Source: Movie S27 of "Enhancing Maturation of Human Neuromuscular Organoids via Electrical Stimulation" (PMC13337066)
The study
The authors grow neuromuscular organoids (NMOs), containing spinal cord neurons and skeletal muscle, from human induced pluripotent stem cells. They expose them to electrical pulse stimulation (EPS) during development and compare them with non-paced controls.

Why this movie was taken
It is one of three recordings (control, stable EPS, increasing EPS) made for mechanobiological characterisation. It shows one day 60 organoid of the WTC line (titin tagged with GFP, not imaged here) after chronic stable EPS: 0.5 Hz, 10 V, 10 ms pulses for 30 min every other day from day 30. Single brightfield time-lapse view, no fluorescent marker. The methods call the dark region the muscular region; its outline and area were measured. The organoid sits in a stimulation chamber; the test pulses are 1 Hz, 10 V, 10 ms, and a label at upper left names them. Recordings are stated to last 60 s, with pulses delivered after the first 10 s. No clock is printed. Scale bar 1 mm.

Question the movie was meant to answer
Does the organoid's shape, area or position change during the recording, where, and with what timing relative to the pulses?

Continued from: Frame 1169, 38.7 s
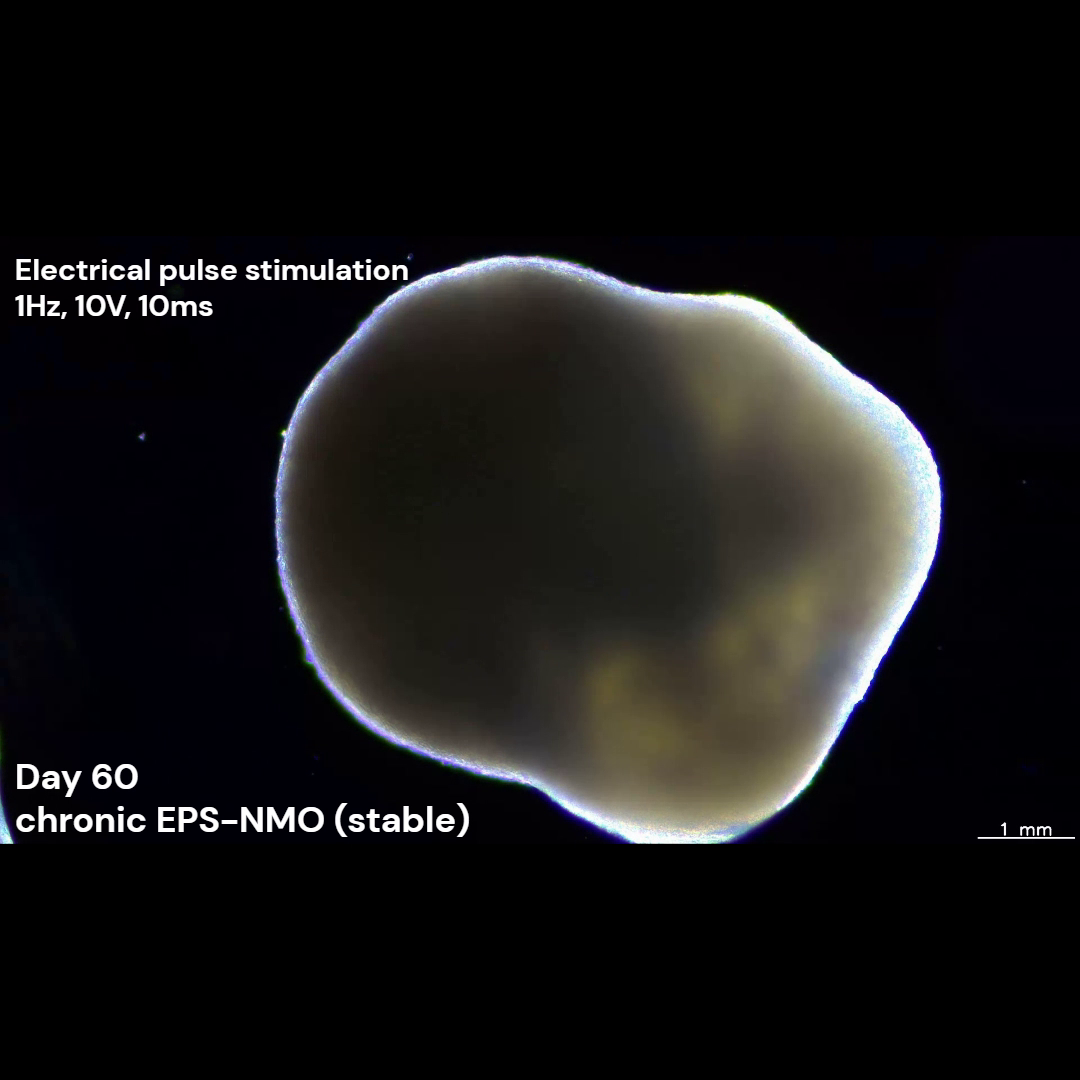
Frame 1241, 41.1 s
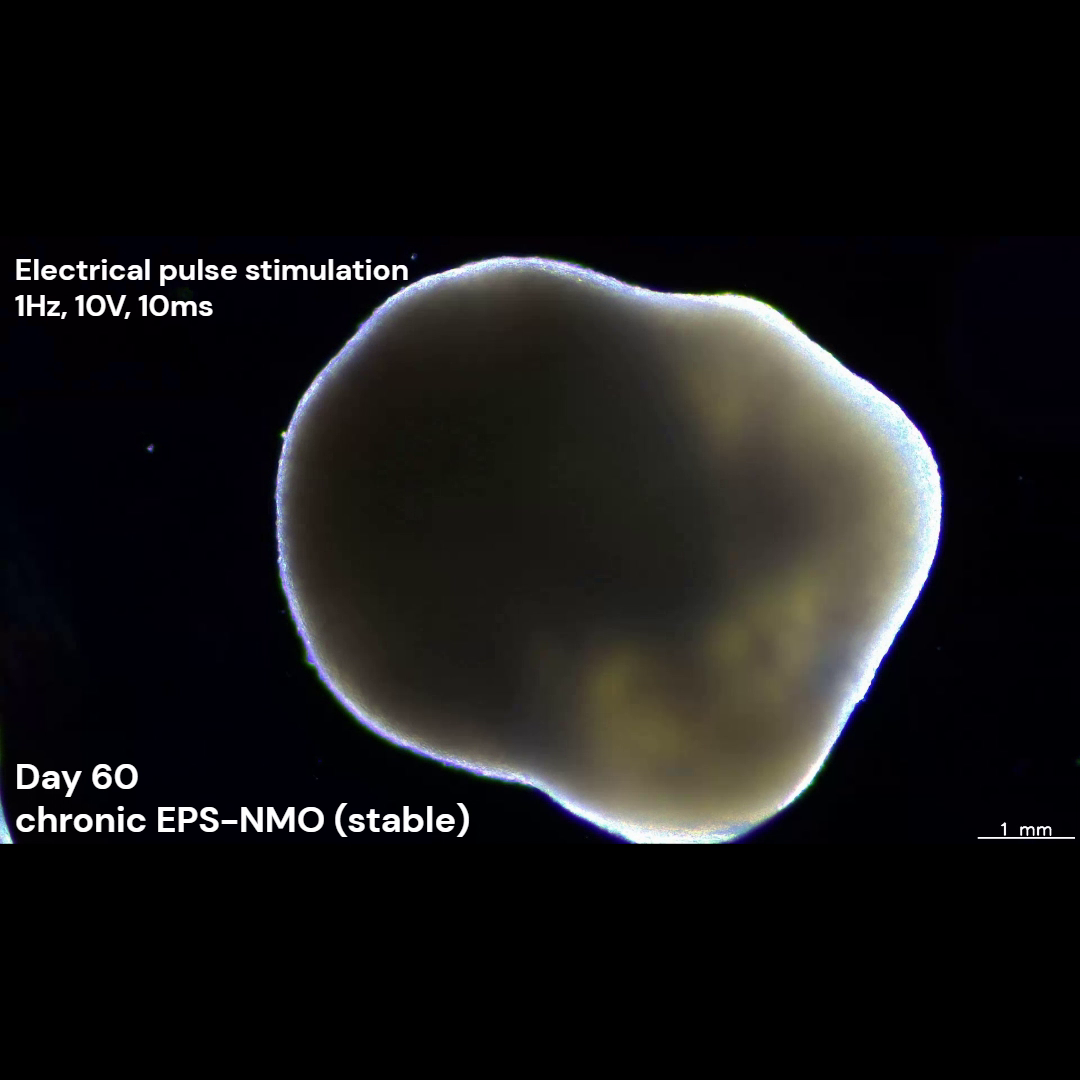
The organoid completes two more sways, starting near 38.9 and 40.0 s, with the free muscular margin moving outward by about 25 to 30 µm and returning by 41.1 s. The paler side follows by about 10 µm and the body widens by roughly 20 µm each time.

Thirty sways have now occurred in just over 30 s, none missing, with a mean interval of about 1.0 s. Locking to the 1 Hz pulses is therefore clear. The muscle, if it is the source, follows every pulse: its fibres recover their excitability and reload calcium within each second.

This does not show how they are excited. A 10 ms field pulse can depolarise fibres directly or fire motor axons, and both routes would give one response per pulse.

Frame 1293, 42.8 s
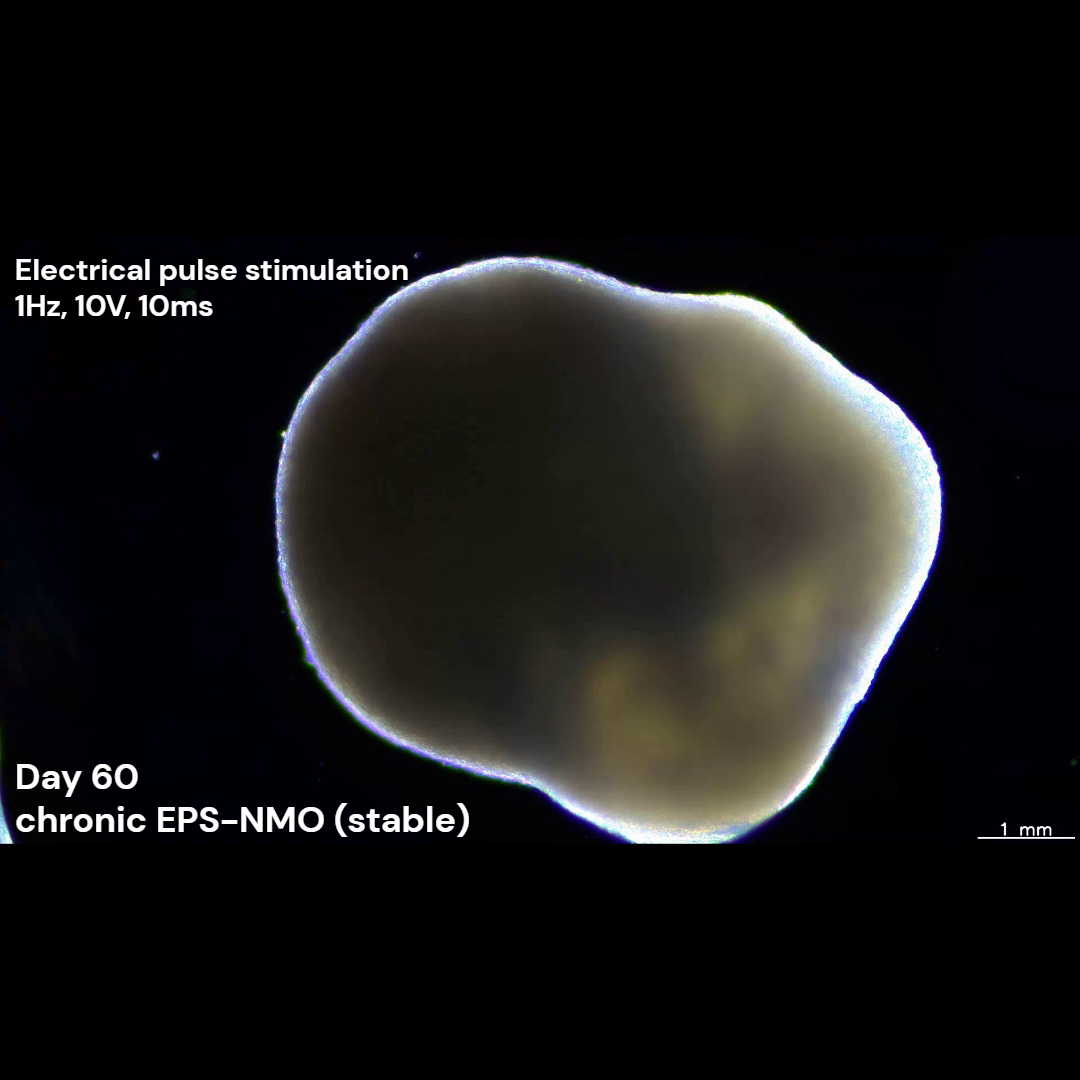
The organoid answers two more pulses, just after 41.1 and at 42.0 s, the first carrying its free muscular margin outward by about 30 µm and the second by about 20 µm. The paler side follows by 5 to 8 µm, a small but repeatable movement.

The widening at each peak is about 0.2 to 0.3% of the body's width. If fibres are twitching, they are probably few, or pull in different directions and largely cancel in such a large mass. Forces inside the tissue cannot shift the whole body without something to push against, so the translation needs contact with the chamber floor or drag from the medium, while the change of shape does not.

The muscular-side particle hesitates during each outward phase, as in earlier beats.

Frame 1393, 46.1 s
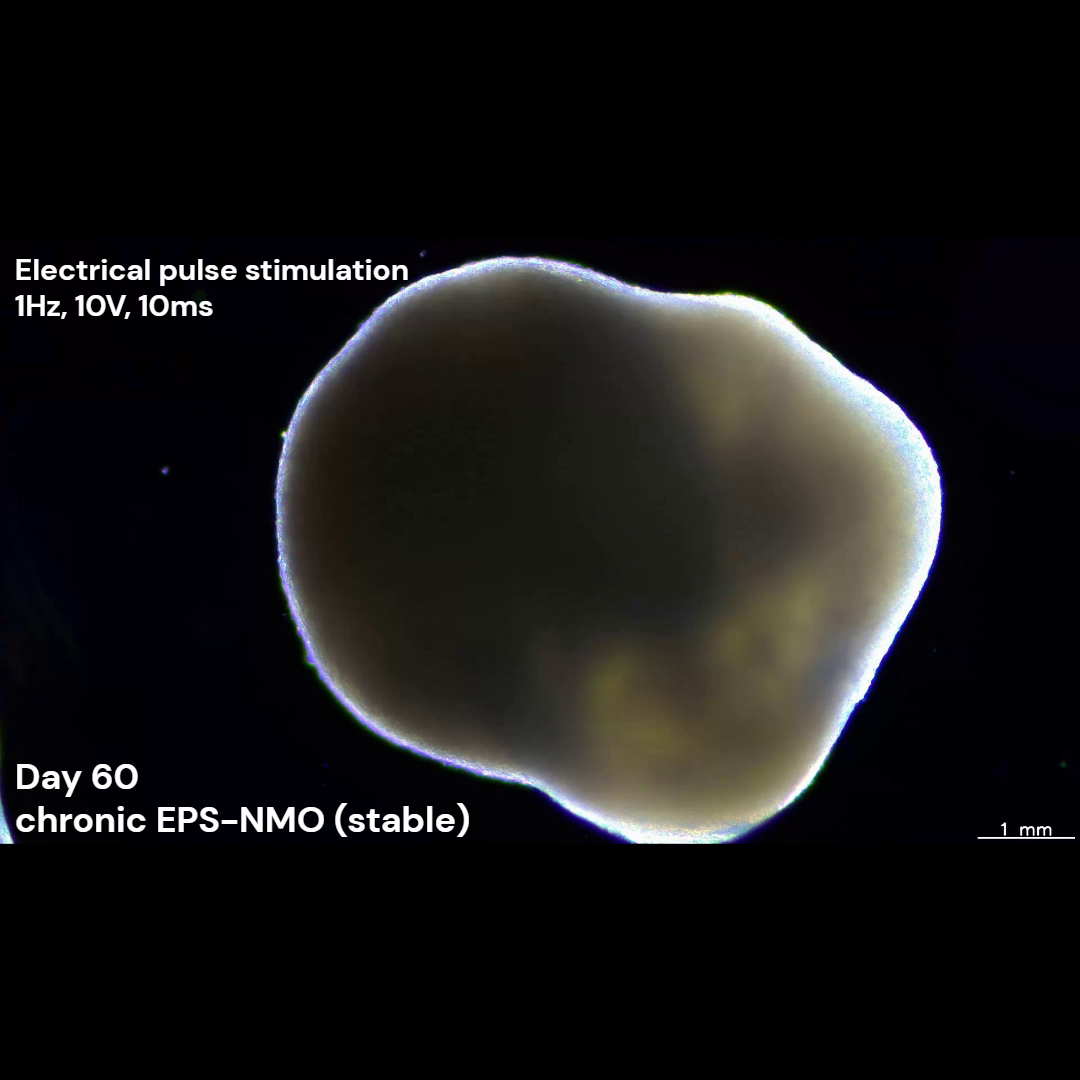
The organoid gives three more sways, starting near 43.1, 44.1 and 45.0 s, and recovers from each, with its free muscular margin moving outward by about 30, 22 and 24 µm. All three follow the pulse rhythm, and the fast slip and slow return are unchanged.

The average is somewhat smaller than the 30 to 35 µm typical between about 16 and 22 s, which suggests a mild decline. Fibre fatigue or fewer recruited fibres could probably cause it, but so could a gradual settling of the body on its support, and the widening at each peak has hardly fallen.

After 35 pulses the body still rests about 20 µm wider than before stimulation, with its margin about 35 to 40 µm further out. This offset is lasting, although nothing shows whether it is active tension.

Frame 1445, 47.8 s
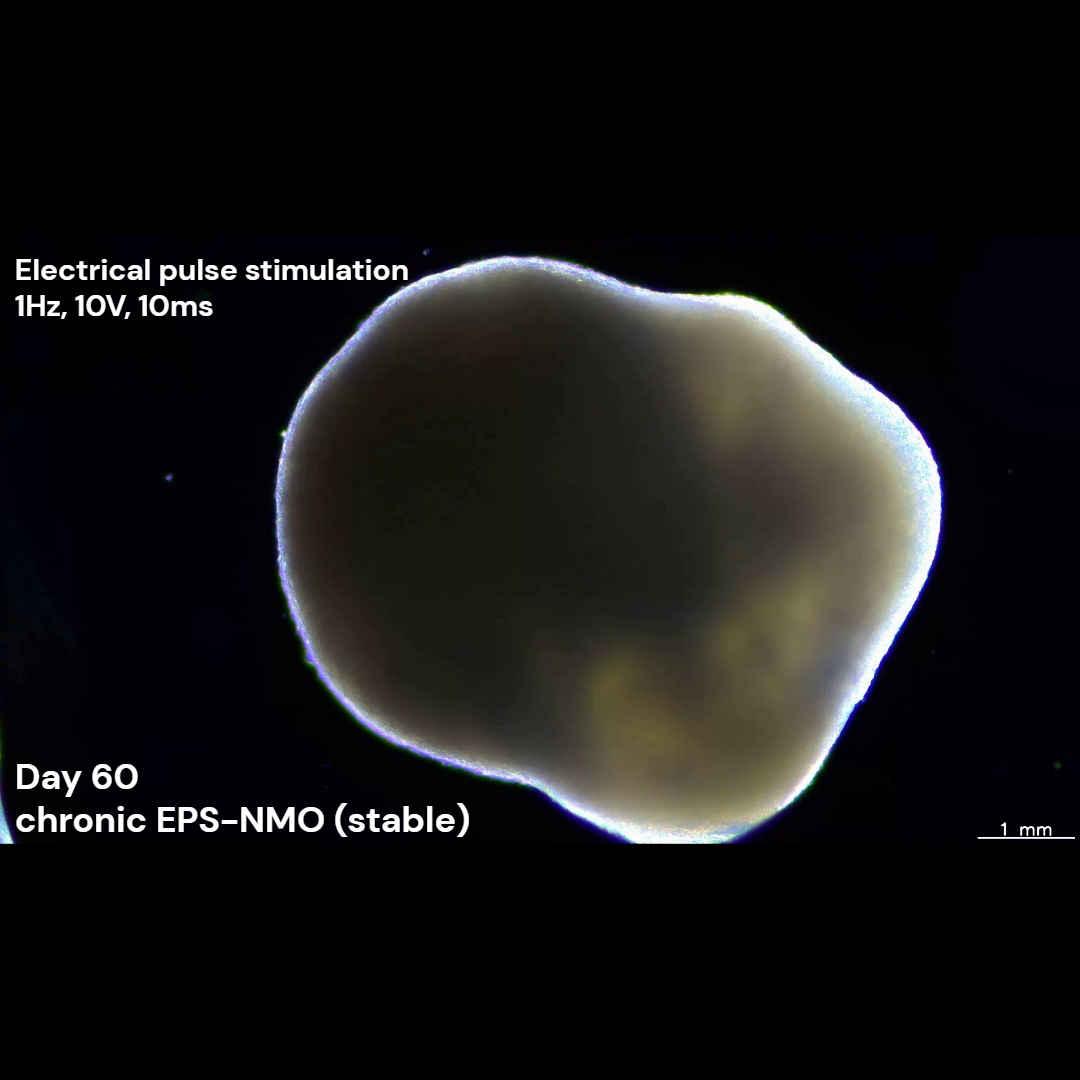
The organoid makes two more sways, starting near 46.1 and 47.2 s, each carrying the free muscular margin outward by about 25 µm before it eases back. A speck attached to the surface moves with it, so the edge itself is displaced rather than just changing in brightness. The paler side follows by about 5 to 15 µm and the body widens by nearly 20 µm at each peak.

The sways are a little smaller than those between about 16 and 22 s but follow every pulse, so if fibres are responding, any fatigue is mild and they still recover within a second. The resting outline between pulses is unchanged.

The loose particle halts or edges back during each outward phase, then resumes its drift.

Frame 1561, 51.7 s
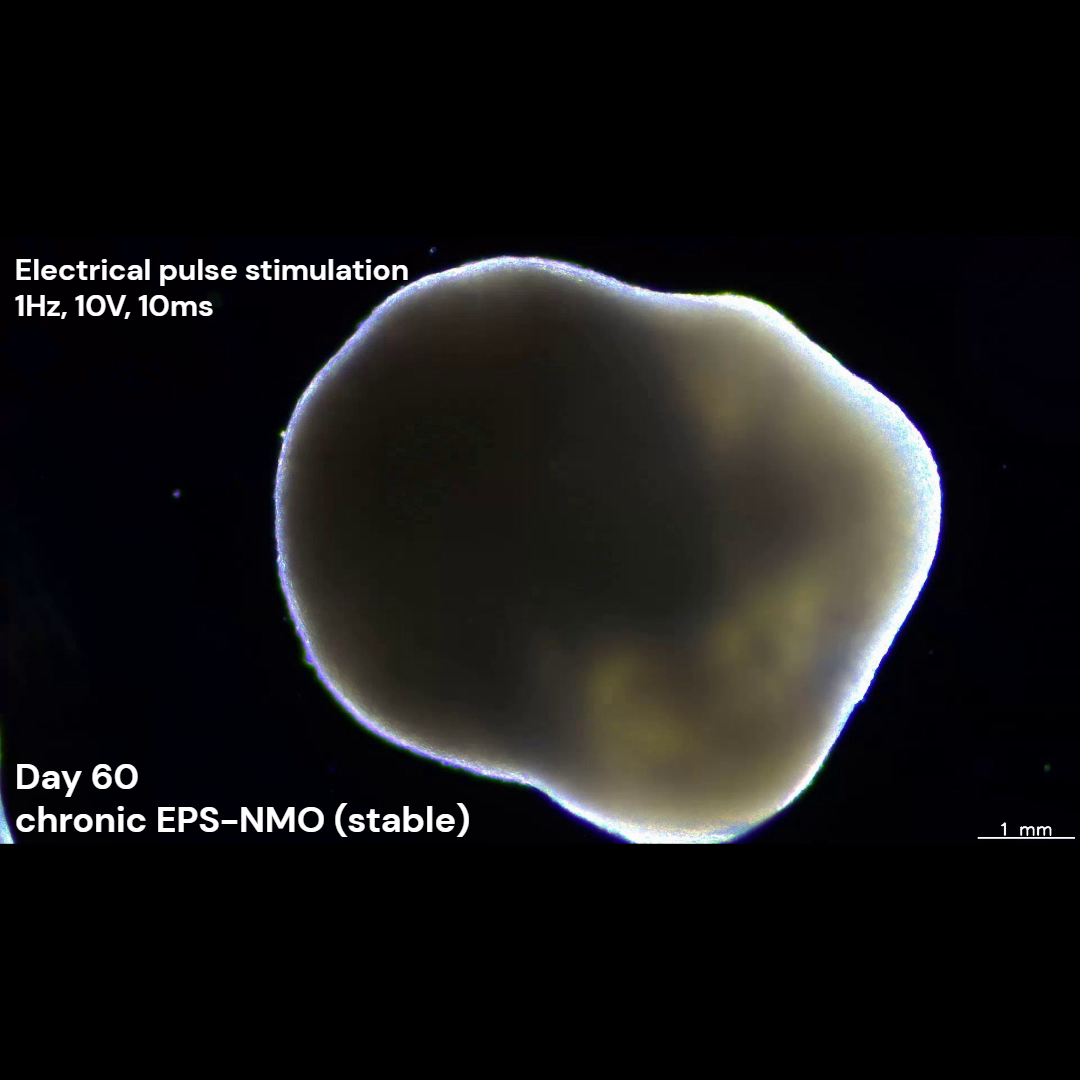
The organoid answers all four pulses in this stretch, with sways starting near 48.1, 49.1, 50.2 and 51.1 s. Each moves the free muscular margin outward by about 25 µm and widens the body by 15 to 25 µm before it recoils. The between-pulse position has not changed, so twitches are not summing; the early offset from the unstimulated shape also remains.

The muscular-side particle steps outward with the margin at every pulse. Its beat-linked movement has grown from roughly half to about 85% of the margin's as it has drifted from about 2.4 mm to 1 mm away, although the sways themselves have become slightly smaller. Coupling that strengthens close to the tissue fits an organoid that drives the fluid, rather than a fluid jolt that drives the organoid.

Its overall drift has meanwhile slowed to about 50 µm per second, from about 110 near 20 s, yet the sways continue, so steady circulation is not what causes them.

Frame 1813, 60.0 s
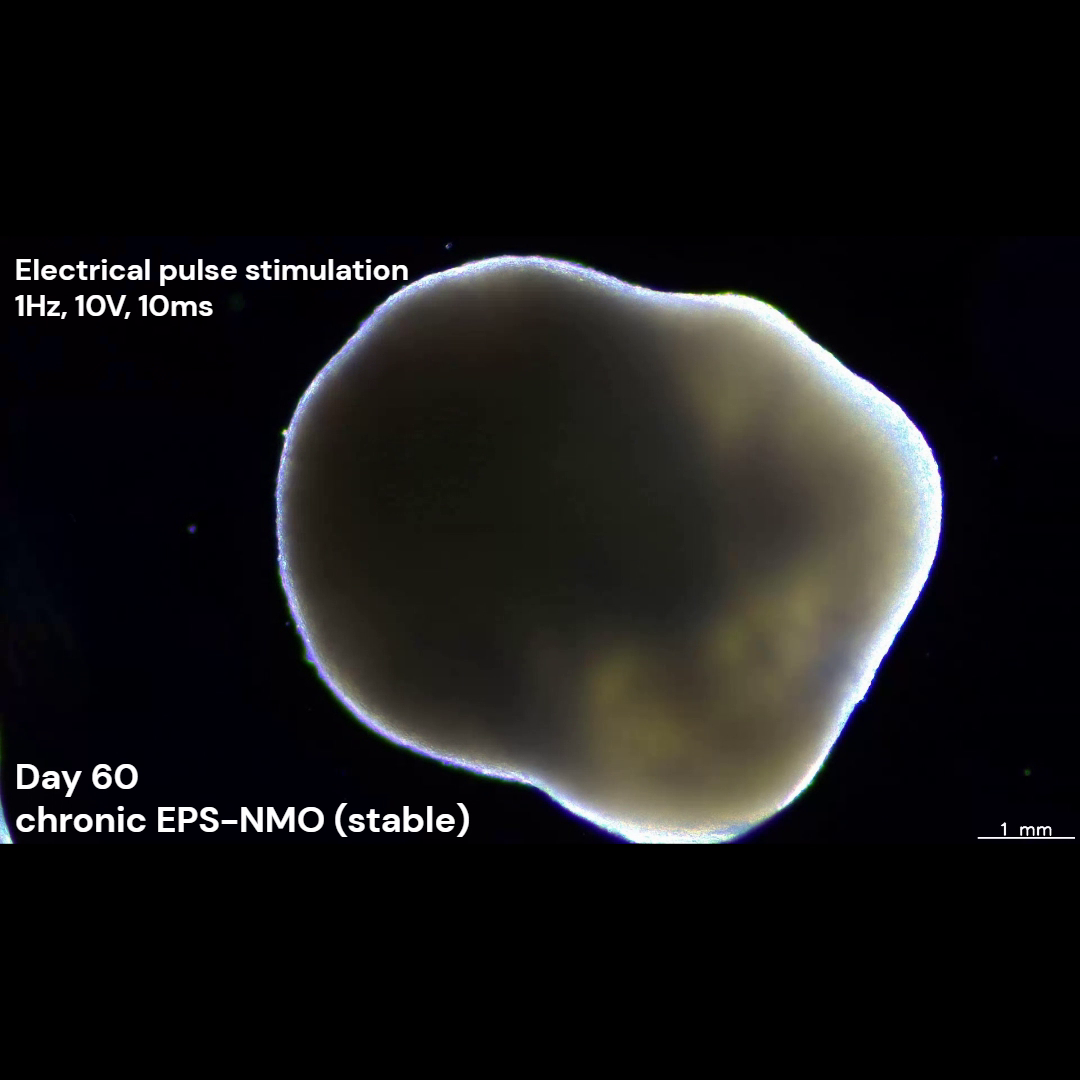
The organoid is still answering every pulse at the end of the recording, with eight more sways between 52.2 and 59.2 s. Each moves the free muscular margin outward by about 20 to 30 µm within 0.1 to 0.3 s, and it creeps back over most of the following second. That makes 50 sways in all, at a mean interval of about 1.0 s.

The sways now average about 24 µm, roughly a quarter less than between 16 and 22 s, so fatigue is possible but mild, and a settling body could give the same decline. Between pulses the margin still lies about 35 to 40 µm outside its unstimulated place and the body is about 20 µm wider. Because stimulation does not stop within view, residual tension and passive reseating cannot be separated.

The change of shape, the slow relaxation and the fluid coupling make twitching muscle the most likely source. Blocking myosin would test this directly; blocking acetylcholine receptors, as curare does in other human neuromuscular cultures (PMC10730704), would test whether motor neurons contribute.

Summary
The organoid combines spinal cord neurons with skeletal muscle. In such tissue, a field pulse can excite fibres directly or through motor axons; calcium release then lets actin and myosin shorten the fibres. During the first 10 s without pulses, this stably paced organoid showed no visible contraction, only a ripple of about 3 µm near 1 Hz. Within about 0.3 s of the pulse label, at 10.7 s, its free muscular margin jumped outward by about 65 µm, the body widened by about 45 µm and the flank beside the lower indentation was drawn inward by about 40 µm. It then gave one sway per pulse to the end, 50 in all: the muscular margin slipped outward by about 20 to 35 µm in 0.1 to 0.4 s and recoiled over most of a second. Between pulses it did not return to its unstimulated shape. The sways shrank by about a quarter. Synchronous muscle twitches are the most likely cause, though no blocker was used to prove it.

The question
Yes: position, shape and area all change, on every pulse. Position: the whole body moves toward its muscular side, the muscular margin two to four times as far as the paler side. Shape: each sway widens the body by about 15 to 25 µm, so the movement is not rigid. Area: the visible outline grows by about 0.5% at the first response and by about 0.2% with each later one; between pulses it stays about 0.2% above rest. The area of the dark muscular region could not be measured reliably, because compression blurs its inner border. Timing: onsets run from 10.7 to 59.2 s at a mean interval of about 1.0 s with none missing; single intervals vary by 0.1 to 0.2 s. No pulse is marked, so latency cannot be measured. The recordings of the non-paced control and the increasing-EPS organoid show the same pattern, one response per pulse with a large first step, so following 1 Hz is not special to stable pacing.

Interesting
The muscular margin moves outward, which looks opposite to shortening. Tissue keeps its volume, so fibres pulling on another axis could squeeze it out, and the inward-drawn lower flank fits this. I am fairly sure of the deformation and less sure of fibre direction. Because the three main organoids recorded all shift the same way in view, a field-directed push is not fully excluded. Myosin inhibition, or pulsing a fixed organoid, would test it.

The first response is about twice as large as later ones and only partly reverses: the margin stays about 35 to 40 µm out and the body about 20 µm wider. Residual tension at 1 Hz or reseating of a loosely held body could explain this. Recording after the pulses stop would separate them.

A body at the edge of view, probably another organoid, moves the opposite way on each beat, which rules out stage or camera shift. A loose particle sways with the muscular margin, and its coupling rises from about half to 85% as it approaches, which suggests that the organoid stirs the fluid. The slow drift is separate: another particle had already drifted about 140 µm before the pulses.

The ripple of about 3 µm before the pulses, near 1 Hz, was not found in the other two recordings. Spontaneous activity, vibration or stray current could cause it. A longer baseline with the stimulator disconnected would tell.

